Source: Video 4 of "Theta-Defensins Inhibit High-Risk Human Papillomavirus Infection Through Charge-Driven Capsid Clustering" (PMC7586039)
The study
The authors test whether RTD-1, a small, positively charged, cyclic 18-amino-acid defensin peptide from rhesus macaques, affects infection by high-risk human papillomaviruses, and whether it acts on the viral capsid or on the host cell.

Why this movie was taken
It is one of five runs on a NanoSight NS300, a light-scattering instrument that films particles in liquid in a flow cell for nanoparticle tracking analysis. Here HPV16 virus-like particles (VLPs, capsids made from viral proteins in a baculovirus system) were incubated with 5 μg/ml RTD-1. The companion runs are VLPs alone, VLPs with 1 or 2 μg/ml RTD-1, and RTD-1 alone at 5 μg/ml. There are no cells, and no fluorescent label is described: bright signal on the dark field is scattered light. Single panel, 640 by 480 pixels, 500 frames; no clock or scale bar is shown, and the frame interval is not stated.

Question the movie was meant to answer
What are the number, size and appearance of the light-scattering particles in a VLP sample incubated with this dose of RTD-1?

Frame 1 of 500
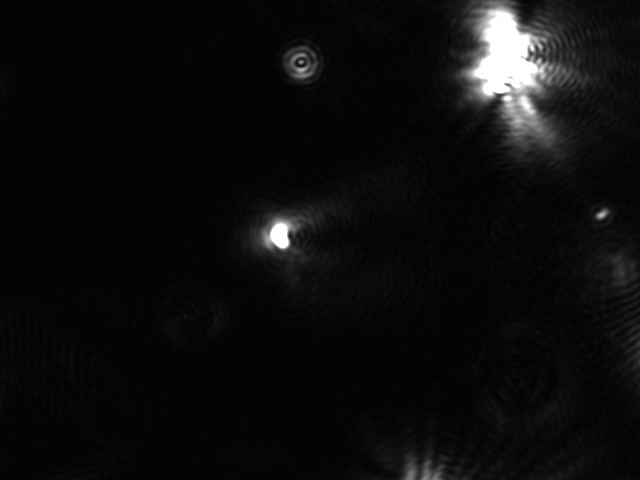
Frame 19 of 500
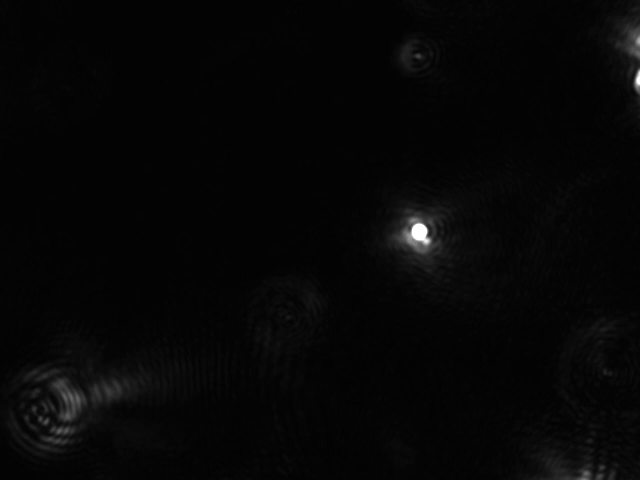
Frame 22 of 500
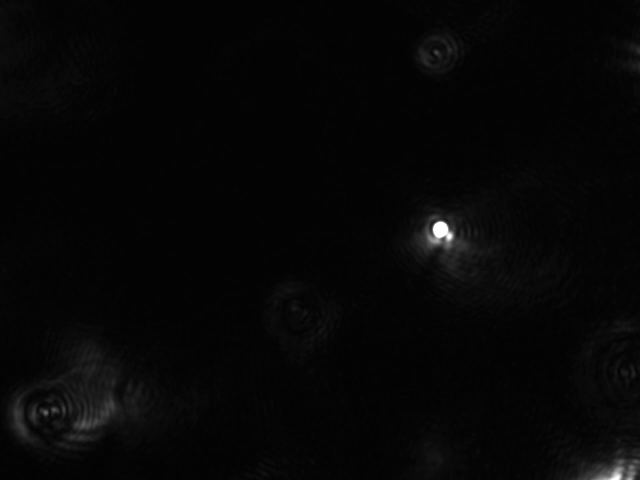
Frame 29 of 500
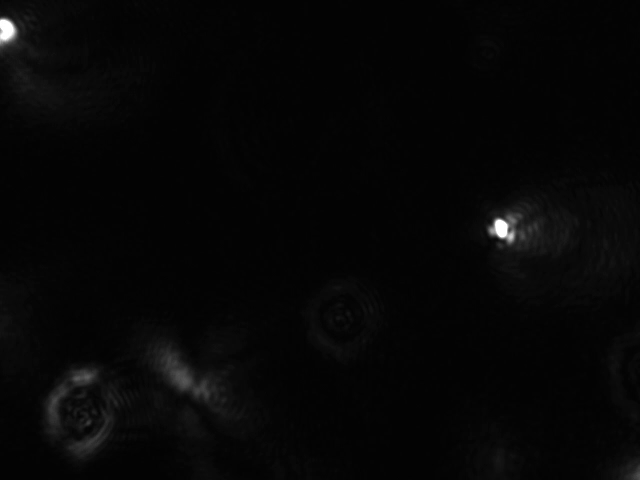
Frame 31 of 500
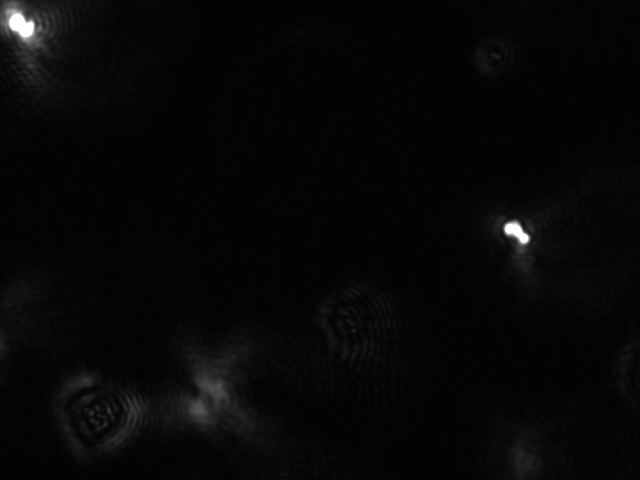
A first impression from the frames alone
The dispersed VLP population is nearly gone, replaced by a few large, irregular scatterers. Seen: a handful of lobed, saturated or ringed bodies crosses the field at any time, with almost no weak jittering points between them. From the earlier notes on the companion runs: VLPs alone show about thirty weak points in an equal dark area, falling to about nine and three with 1 and 2 μg/ml RTD-1, and RTD-1 alone is nearly empty. Known: scattering rises very steeply with size for particles much smaller than the wavelength. Inference: RTD-1 gathered VLPs into clumps before filming, probably by charge neutralisation or bridging. This would put its action on the capsid rather than requiring a host cell. Lower camera gain, dilution or collapse of the shells into clumped L1 could contribute.

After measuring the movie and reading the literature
Defensin clumps virus shells; paper says so
In one recording with 5 μg/ml of the monkey peptide RTD-1, the many small light-scattering specks seen in HPV16 shells alone are nearly gone and large irregular clumps pass instead, as the source paper itself reports.

HPV16 virus-like particles are hollow shells of capsid protein; RTD-1 is a small positively charged ring peptide. The first reader saw that at 5 μg/ml the fine specks had nearly gone and a few large, lobed scatterers remained. The pixels agree. There is one movie per dose, gain was not found in the Methods, and free capsid protein was not measured, so none of these could be checked.

In 40 of 40 sampled frames, weak points were fewer than in any of 40 frames of VLPs alone. Density fell from 64 to 19, 9 and 5 per field at 0, 1, 2 and 5 μg/ml, with about 1 in RTD-1 alone. Saturated bodies over 400 pixels appeared in 0, 12, 25 and 35 of 40 frames, and in 0 of 40 with RTD-1 alone; they also became less round. Real specks pasted into this movie's dark areas were recovered 534 times in 563, but only 54% at half brightness. Gain alone would have to fall over 20-fold, while 35 of 40 frames are brighter than any sampled VLP-only frame.

Some measurements went the other way. At the lowest threshold, 5 μg/ml had no fewer points than 2 μg/ml. Distinct large bodies were about equal, 32 and 33, so the highest dose gives bigger rather than more clumps. The low-glare stretch, frames 19-48, held no body over 400 pixels and was dimmer than VLPs alone. Jitter, a size measure independent of gain, did not separate doses.

Clustering of VLP material by the peptide remains by far the best account. It is inferred from different populations; no joining was observed. Charge as the cause, bridging versus neutralisation, and intact shells are untested here.

All of this is the source paper's central result. Figure 3 plots falling particle number including 5 μg/ml, larger sizes up to 2 μg/ml, electron-microscope masses and rescue by calcium chloride, and the text cites these videos. Figure 1 shows that treating virus, not cells, inhibits infection, and Supplementary Figure 2 shows clusters on cells. One tension is that infection is unchanged at 1 μg/ml, where VLPs have already lost 71% of weak points; particle type differs, so this is only a lead. The nearest other paper I opened says the α-defensin HD5 aggregates HPV16 but that this does not explain its inhibition. Beyond counts, nothing new remains, so the score is low.

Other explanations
1. Lower gain or shutter at 5 μg/ml, as sole cause (about 2%). For: gain not found in Methods; frames 19-48 are dim. Against: over 20-fold dimming needed, yet 35/40 frames are brighter than any sampled VLP-only frame and large bodies grow. A change of about 2-fold is not excluded: half-bright spike-ins are found only 54% of the time.
2. Dilution, settling or adsorption alone (about 2%). Against: cannot create bodies over 400 px, 35/40 versus 0/40 frames. Partial loss is possible; mass balance untested.
3. RTD-1 self-aggregates without VLP (under 1%). Against: RTD-1 alone has 0/40 frames with a large body and about 1 weak point per field. Co-aggregation of peptide with VLP protein remains open.
4. Collapse of shells into clumped L1 (about 10-15% as a component; overlaps the main claim). TEM shows dense masses without resolved capsids; neither TEM nor video settles it.
5. Glare hiding points (under 1%). Against: glare masked, 534/563 spike-ins recovered; the low-glare frames 19-48 give the same low density.
6. Carry-over or sample debris in one run (about 3%). For: one movie per dose. Against: graded at 1 and 2 μg/ml, and Fig 3A averages five video segments per dose.

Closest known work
Nearest: PMC7586039 (source, opened). Same samples, same finding. Left as new: only my counts of weak points, large-body shape and summed light, including 5 μg/ml, and the spike-in check; no new biology.
PMC5263252 (opened at passages): HD5, an α-defensin, aggregates HPV16 pseudovirions in vitro, and BK polyomavirus aggregation blocks binding (citing Dugan 2008, not opened). Differs: peptide class, and aggregation judged insufficient to inhibit HPV.
PMC3503628 (opened at passages): NTA of viruses reports on aggregation and depends strongly on shutter, gain and threshold. No defensin.
PMC4757414 (search opening only): HPV16 VLPs alone can be colloidally unstable.
PMC12326976 (search opening only): a branched defensin-derived peptide aggregates influenza virus.
The source also credits θ-defensin aggregation of influenza A virus to its ref 23 (not opened).

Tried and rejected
- Brownian jitter as gain-independent size, px²/frame: weak points 1.89 (354 tracks), 1.45 (127), 1.69 (37), 1.42 (7) for VLP, +1, +2, +5; saturated bodies 0.79, 0.83, 0.99, 0.80. Bodies over 400 px: 0.64 (6 tracks, CI 0.22-1.41) at +5 but 1.40 (11) at +2. It does not support larger size by dose; flicker and few tracks make it weak. Inconclusive and not in favour.
- Threshold 2: +5 is not below +2; not used for that step.
- Distinct-body count: 33 at +2, 32 at +5, so 'more clumps at 5 than at 2' is rejected; approximate linking, unequal movie lengths.
- Dark-block noise as a gain gauge: confounded by compression and unresolved particles.

